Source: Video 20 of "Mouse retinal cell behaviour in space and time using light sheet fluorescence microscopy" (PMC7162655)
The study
The authors develop light-sheet fluorescence microscopy of the mouse eye, fixed and live, and use it to examine retinal blood vessels in normal development and in the oxygen-induced retinopathy (OIR) model. In OIR, pups are kept in 75% oxygen from P7 to P12 and then returned to room air, and vessels regrow abnormally.

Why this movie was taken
It is part of the live imaging of OIR retinas, apparently in vasculature away from the vascular tufts. Retinas from mT/mG x Cdh5(PAC)-CreERT2 mice, given tamoxifen so that endothelial cells express GFP (green; membrane-targeted in this reporter), were dissected, generally at P17, cut into quarters and embedded in agarose in warm medium. Single panel, green only. Each frame is a maximum intensity projection of a light-sheet stack, drift-corrected and background-subtracted; one image per minute, printed clock (h:min:s) from 00:00:00 to 02:22:00. Scale bar 10 µm. The file holds about two frames per distinct image.

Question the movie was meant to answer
How do endothelial cells in OIR retinal vessels behave over a couple of hours, in position, shape and fate?

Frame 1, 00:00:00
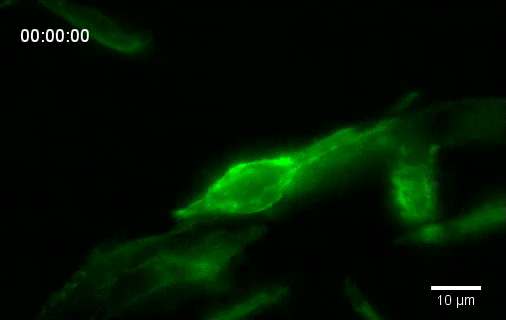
Endothelial cells line these retinal capillaries as thin, flattened sheets, joined edge to edge by VE-cadherin junctions and normally held quiet by flow, pericytes and low VEGF. In OIR, hyperoxia is known to suppress VEGF and prune immature capillaries. On return to room air the avascular retina becomes hypoxic, VEGF surges, and endothelial cells migrate, divide and sprout, often abnormally. This explant has lost blood flow, so what follows will reflect the cells' own activity and residual tissue signals. The movie asks whether they stay put, change shape, move, divide or die within about two hours.

Cre recombination has put membrane GFP into the endothelium, so the signal traces cell surfaces and folds rather than nuclei. One cell dominates: its oval body, nearly 20 µm long, has a strongly labelled rim around a dimmer interior, probably the nucleus-containing part bulging from the vessel wall. It tapers to a short point at one end, and at the other its membrane appears to continue along the capillary toward a branch point. A thin spur near that junction could be a filopodium or a sliver of neighbouring vessel. Rounding before division, migration, or a stationary bulging cell all remain possible; one frame cannot separate them.

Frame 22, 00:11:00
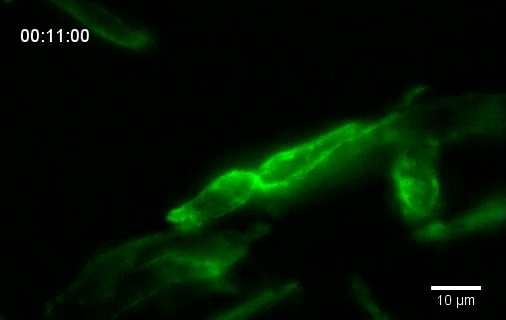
The endothelial cell is dividing, which settles the question left open at the start: the oval body was a mitotic cell, so its dim interior was probably mitotic cytoplasm rather than an intact nucleus. It holds its shape until about 2 min, then lengthens along the capillary and indents on one flank by 4 min, probably as anaphase separates the unlabelled chromosomes. The furrow deepens from that flank, and by 9 to 11 min the two lobes meet at a narrow, strongly labelled waist. In other animal cells, RhoA-driven actomyosin contraction pinches the membrane this way; the bright waist fits two apposed membranes, though final abscission cannot be judged.

The division plane lies across the vessel, placing the daughters end to end, which would add cells along its length. Both are already elongated, the one nearer the branch more slender, while the opposite tip broadens into a bright, folded end, perhaps from respreading or membrane blebbing.

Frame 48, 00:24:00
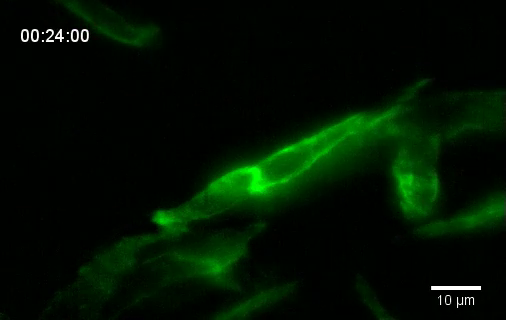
The two daughters are leaving cytokinesis and settling back into the vessel wall as neighbours. The pinched waist widens from about 17 min, and by 24 min the daughters meet along a bright, S-shaped boundary roughly 4 to 5 µm long, while the notches beside it fill out. This suggests that furrow constriction has given way to spreading of the daughter membranes against each other. In other epithelia, Rac and Arp2/3-driven actin extends such interfaces as cadherin junctions form; here, membrane GFP shows close contact but neither VE-cadherin nor abscission.

The daughter farther from the branch advances its bright tip steadily by roughly 2 to 3 µm, lengthening and thinning behind it as the shared boundary stays nearly in place. That favours respreading along the capillary over migration of the whole cell, and sustained extension makes transient blebbing a poorer explanation for the tip. The daughter nearer the branch acquires a smoother outline around a dim oval interior, perhaps a re-formed nucleus.

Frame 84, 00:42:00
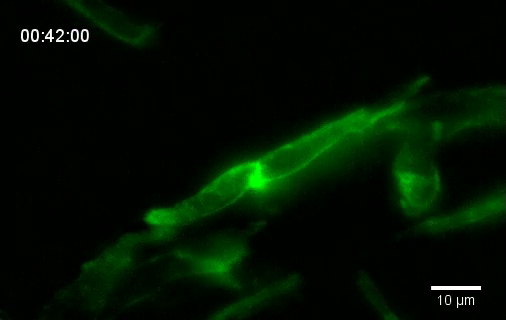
The two daughters stay joined end to end and reshape within the capillary wall instead of separating. Their S-shaped boundary straightens, and its signal concentrates into a bright mass at one edge by about 27 to 30 min, which then persists. The contact does not clearly lengthen further, so its rapid expansion seems to be over. The mass probably reflects folded or stacked membrane at the maturing contact. It could also hold the midbody, where ESCRT-III completes abscission in other animal cells, but membrane GFP cannot identify it.

The daughter farther from the branch now shows a clearer rim around a dim oval interior, like its sister, consistent with a re-formed nucleus in each. Its bright tip broadens and advances only another 1 to 2 µm, slower than before, while the shared boundary barely moves: respreading continues without whole-cell migration. Beside the branch, a neighbouring endothelial cell is also reorganising. Its brightest membrane gathers along one flank, and a thin process rises from the opposite flank to a bright knob at the branch by about 30 min. This process appears continuous with the cell, so it is more likely that cell's own protrusion or edge fold than part of the vessel behind it.

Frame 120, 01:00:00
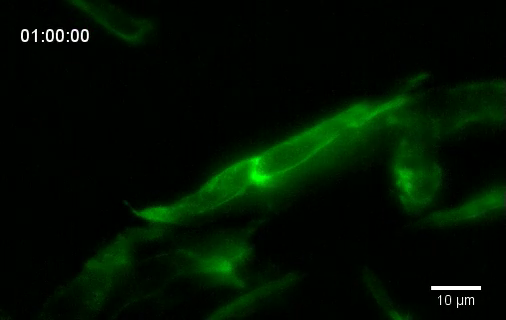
The daughter farther from the branch has moved from broad respreading to a more polarised protrusion. Its blunt, bright end tapers from about 45 min and creeps forward roughly 2 µm. A fine process then emerges from the point by 54 to 57 min and reaches about 3 µm by 60 min, angled away from the capillary axis. Because it appears ahead of an advancing tip, it is more likely a filopodium than a retraction fibre. In sprouting endothelium, VEGF guides such actin-bundle probes, but one process does not make this a tip cell.

The sisters' contact stays in place, so the cell still extends from an anchored rear. The bright mass there shrinks, mostly after 51 min and faster than the sister's own membrane dims, leaving a thinner, curved boundary; bleaching alone does not explain this, so excess membrane is probably being unfolded into the spreading surface or internalised. Neither daughter separates or fragments. The neighbouring cell beside the branch keeps condensing: its brightest membrane is by about 54 min confined to one flank, over little more than half the area it covered at 24 min. Its thin process at the branch fades by about 51 min, through retraction or a move out of the sharpest focus.

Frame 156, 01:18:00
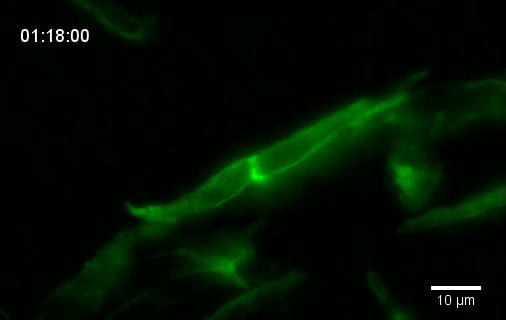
The daughter farther from the branch is converting its fine probe into a broader protrusion. Its filopodium stops lengthening at about 3 min into this interval, and its end then withdraws by less than 1 µm. The thicker, brighter cell tip meanwhile advances roughly 1.5 to 2 µm along the same line, so that from about 69 min only a short, upturned hook remains. The probe probably set the direction and the cell filled in behind it, perhaps by branched actin growth or membrane flowing into its base. Simple retraction would not explain the forward-moving thick tip, although partial shortening contributed.

The sisters' contact again holds its position and sharpens into a straighter, narrow boundary about 4 to 5 µm long, with bright membrane persisting at one edge. This fits a stable interface still being remodelled, while the nearer daughter changes little. The neighbouring cell beside the branch stays condensed, with its brightest membrane on one flank, and a faint process becomes visible again at the branch from about 75 to 78 min. Its return at the same place suggests a structure that persisted out of focus or regrew; it is too faint here to say which.

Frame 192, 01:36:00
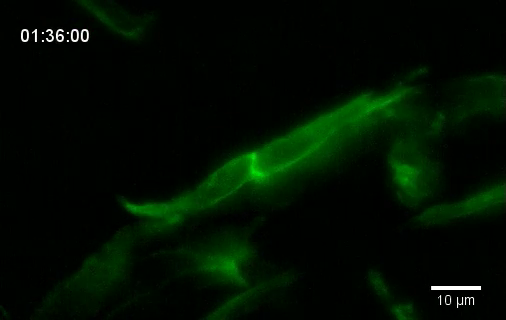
The daughter farther from the branch is extending in bursts, not at a steady pace. Its hooked tip stays almost stationary until about 90 min, then tapers into a smooth, curved point that flickers forward and back and has gained roughly 1 µm by 96 min. A pause followed by renewed protrusion suggests that actin growth is cycling against membrane tension or adhesion, although neither is labelled. The tip still bends away from the capillary axis, so the cell could be probing beyond the wall or following an unlabelled surface; no new vascular contact is evident.

The sisters' contact remains in place while its signal narrows, and the bright mass at its edge shrinks again, probably as excess membrane is further smoothed or internalised. The daughter nearer the branch may also be respreading: its slender end lengthens by about 1 to 1.5 µm after 84 min, but a slight focal shift could contribute. Both daughters remain intact and apposed, with no sign of death or separation. The neighbouring cell's process at the branch comes and goes but is clear again by 96 min, so it outlasts a typical filopodium and may still tie that cell to the branch.

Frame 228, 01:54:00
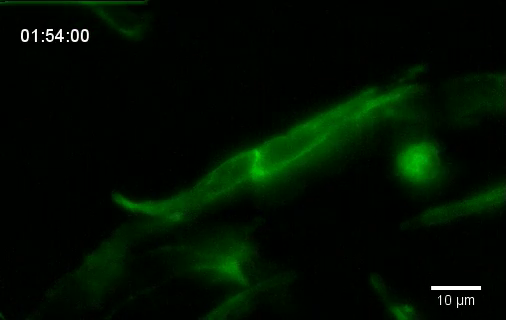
A neighbouring endothelial cell beside the branch abruptly lets go of its spread shape and rounds up, while the sisters stay calm. Up to about 106 min the cell is irregular, and its process at the branch lengthens back toward the cell body. By 107 to 108 min the body has become a bright-rimmed cup and that process is its single tail; the tail is drawn in by 111 min as the cell shifts roughly 2.5 µm toward it, leaving a lobed ball. By 114 min the ball is compact, bright and about 8 to 9 µm across. Adjacent vessels hold their shape, so focal drift is an unlikely cause. Such speed implies strong actomyosin contraction with loss of adhesion. Apoptosis is my leading guess: the ball is far smaller than the earlier 20 µm mitotic cell, lacks its dim interior, and its lobes could be ROCK-driven blebs. Mitotic rounding or simple detachment remains possible; division or fragmentation would decide.

The farther daughter flicks its tip forward by roughly 1.5 µm at 97 to 99 min, withdraws about half of this by 100 min, then creeps out again and becomes blunter, for a net gain of only about 1 µm. The sisters' contact persists, with little net change.

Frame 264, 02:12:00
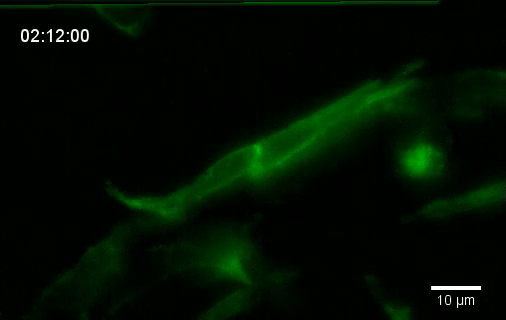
The rounded neighbour is now blebbing violently. A faint, thin-walled membrane bubble pushes out on the side facing the branch at about 115 to 116 min, and by 120 to 123 min it is a loop some 5 to 6 µm across, as wide as the cell's bright core, which has meanwhile contracted. The bubble is gone at 124 min, when the core broadens and dims, reappears at 125 to 127 min, and gives way to a smaller bulge by 128 to 130 min. In blebbing cells, cortical contraction drives cytoplasm under membrane freed from the cortex, and a new myosin-containing cortex can pull it back (PMC6414319). Such cycles suggest a cell still sealed and contractile, not yet lysed. Blebbing fits early apoptosis but does not prove it: retinal endothelial cells in diabetic rats bleb through ROCK-1 without signs of apoptosis (PMC5562711), and blebs also accompany cytokinesis. No furrow or separate fragment appears, so apoptosis stays my leading guess beside detachment with dynamic blebbing or an aborted mitosis.

The farther daughter resumes probing after a pause. Its tip barely moves until about 128 min, then within a few minutes the blunt end extends a fainter, narrower process roughly 1 to 1.5 µm further, still angled away from the capillary. This supports extension in bursts. The sisters' contact stays anchored, while the nearer daughter's interior outline becomes slightly straighter, perhaps as it flattens into the wall.

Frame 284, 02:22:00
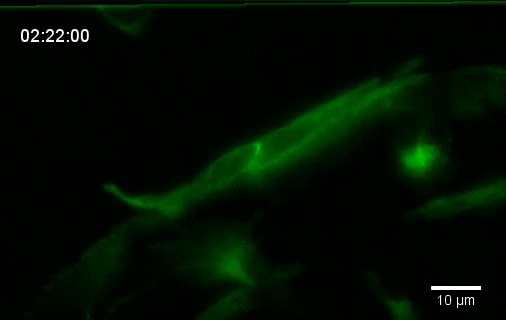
The farther daughter is again consolidating a fine probe into a sturdier protrusion, repeating its earlier cycle. Its process gains less than 1 µm, mostly by about 137 min, then thickens and brightens toward a blunt end, probably as actin and membrane fill in behind the tip. The nearer daughter's slender end also reaches roughly 1 to 2 µm further along the capillary while the adjacent spur barely shifts, making respreading likelier than focal drift. Their contact thins into a curved boundary continuous with the farther cell's rounded outline, consistent with continued smoothing of excess membrane.

The neighbour's blebbing has subsided: the large bubbles do not re-form, and the core tightens again into a compact, lobed ball without respreading or dividing. A faint curved membrane still lies outside it toward the branch, probably the remnant of a bleb, and a short spike on the same side may be a retraction fibre or residual tether. A calmer, smaller cell with no separate fragments fits a dying cell after its active blebbing, but also a detached cell that has merely gone quiet; apoptosis remains plausible but unproven.

Over the recording, one endothelial cell divided along its vessel and its daughters stayed attached while spreading outward; another lost its spread form, rounded up and blebbed. In this explant, division and shape change thus proceeded without blood flow.

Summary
Endothelial cells line retinal capillaries as flat, joined sheets; in OIR, hypoxia-driven VEGF is known to push them to divide and sprout. In this flow-free explant, one membrane-GFP-labelled cell, an oval body nearly 20 µm long at the start, elongated from about 2 min. It furrowed from 4 min and had a tight waist by 9 to 11 min, dividing across the vessel so its daughters lay end to end. From about 17 min the waist widened into a broad contact that stayed in place to the end, sharpening as its bright mass shrank; bleaching contributes to the dimming, but the mass also shrank relative to the adjacent membrane.

The daughter farther from the branch lengthened by roughly 9 µm between 24 and 142 min, in bursts, with probes at 54 to 60, 97 to 99 and 128 to 132 min; the first and last were followed by thickening of the tip, the second was partly withdrawn. Its sister elongated less dramatically. Beside the branch, a neighbouring cell's brightest membrane was confined to one flank by about 54 min. The cell drew in a single tail and rounded up between 106 and 114 min, threw out large, retracting blebs from about 115 to 130 min, and ended as a compact ball.

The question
The movie answers partly. Position: the sisters held their shared contact and did not migrate as whole cells, once common drift is discounted (24 to 142 min). Shape: the farther daughter extended a curved process, the clearest change after division (24, 78, 114 and 142 min). Fate: division is clear from 0 to 24 min, and both daughters survived, still attached, to the end. The neighbour rounded (106 to 114 min) and blebbed (115 to 130 min), but early apoptosis, detachment with non-lethal blebbing and aborted mitosis cannot be distinguished. One field without nuclear, junction or death markers, or a normal-retina control, cannot show how common these behaviours are or whether OIR causes them.

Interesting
1. The sisters differ: the one farther from the branch protrudes more. This could reflect unequal inheritance of VEGF signalling, as proposed for endothelial tip-cell division (reviewed in PMC7533553), or simply more free space. The difference is clear; the cause is a guess. Tracking many sister pairs with a VEGFR2 or phospho-ERK reporter, with and without VEGFR inhibition, would test it.

2. The mother stayed elongated and tapered, and its division added cells along the vessel. Limited rounding might preserve wall continuity during mitosis. I am fairly sure of the shape, but entry into mitosis was missed and the lumen is unlabelled. Earlier imaging with a chromosome reporter, a VE-cadherin reporter and a luminal dye would test this.

3. The neighbour initially seems to span between the branch and an adjoining vessel, then withdraws its process, collapses into an isolated ball and blebs. This could be regression of a connecting segment, or explant damage. Flow-dependent pruning is driven by endothelial migration without needing apoptosis, whereas hyperoxia in OIR kills endothelial cells by BAK/BAX-dependent apoptosis (PMC7410052), so which one this resembles matters. The collapse and blebbing are clear; the connection is only moderately certain in projection. Caspase-3 and annexin V reporters, collagen IV staining for an empty sleeve, and gentler illumination would separate these.

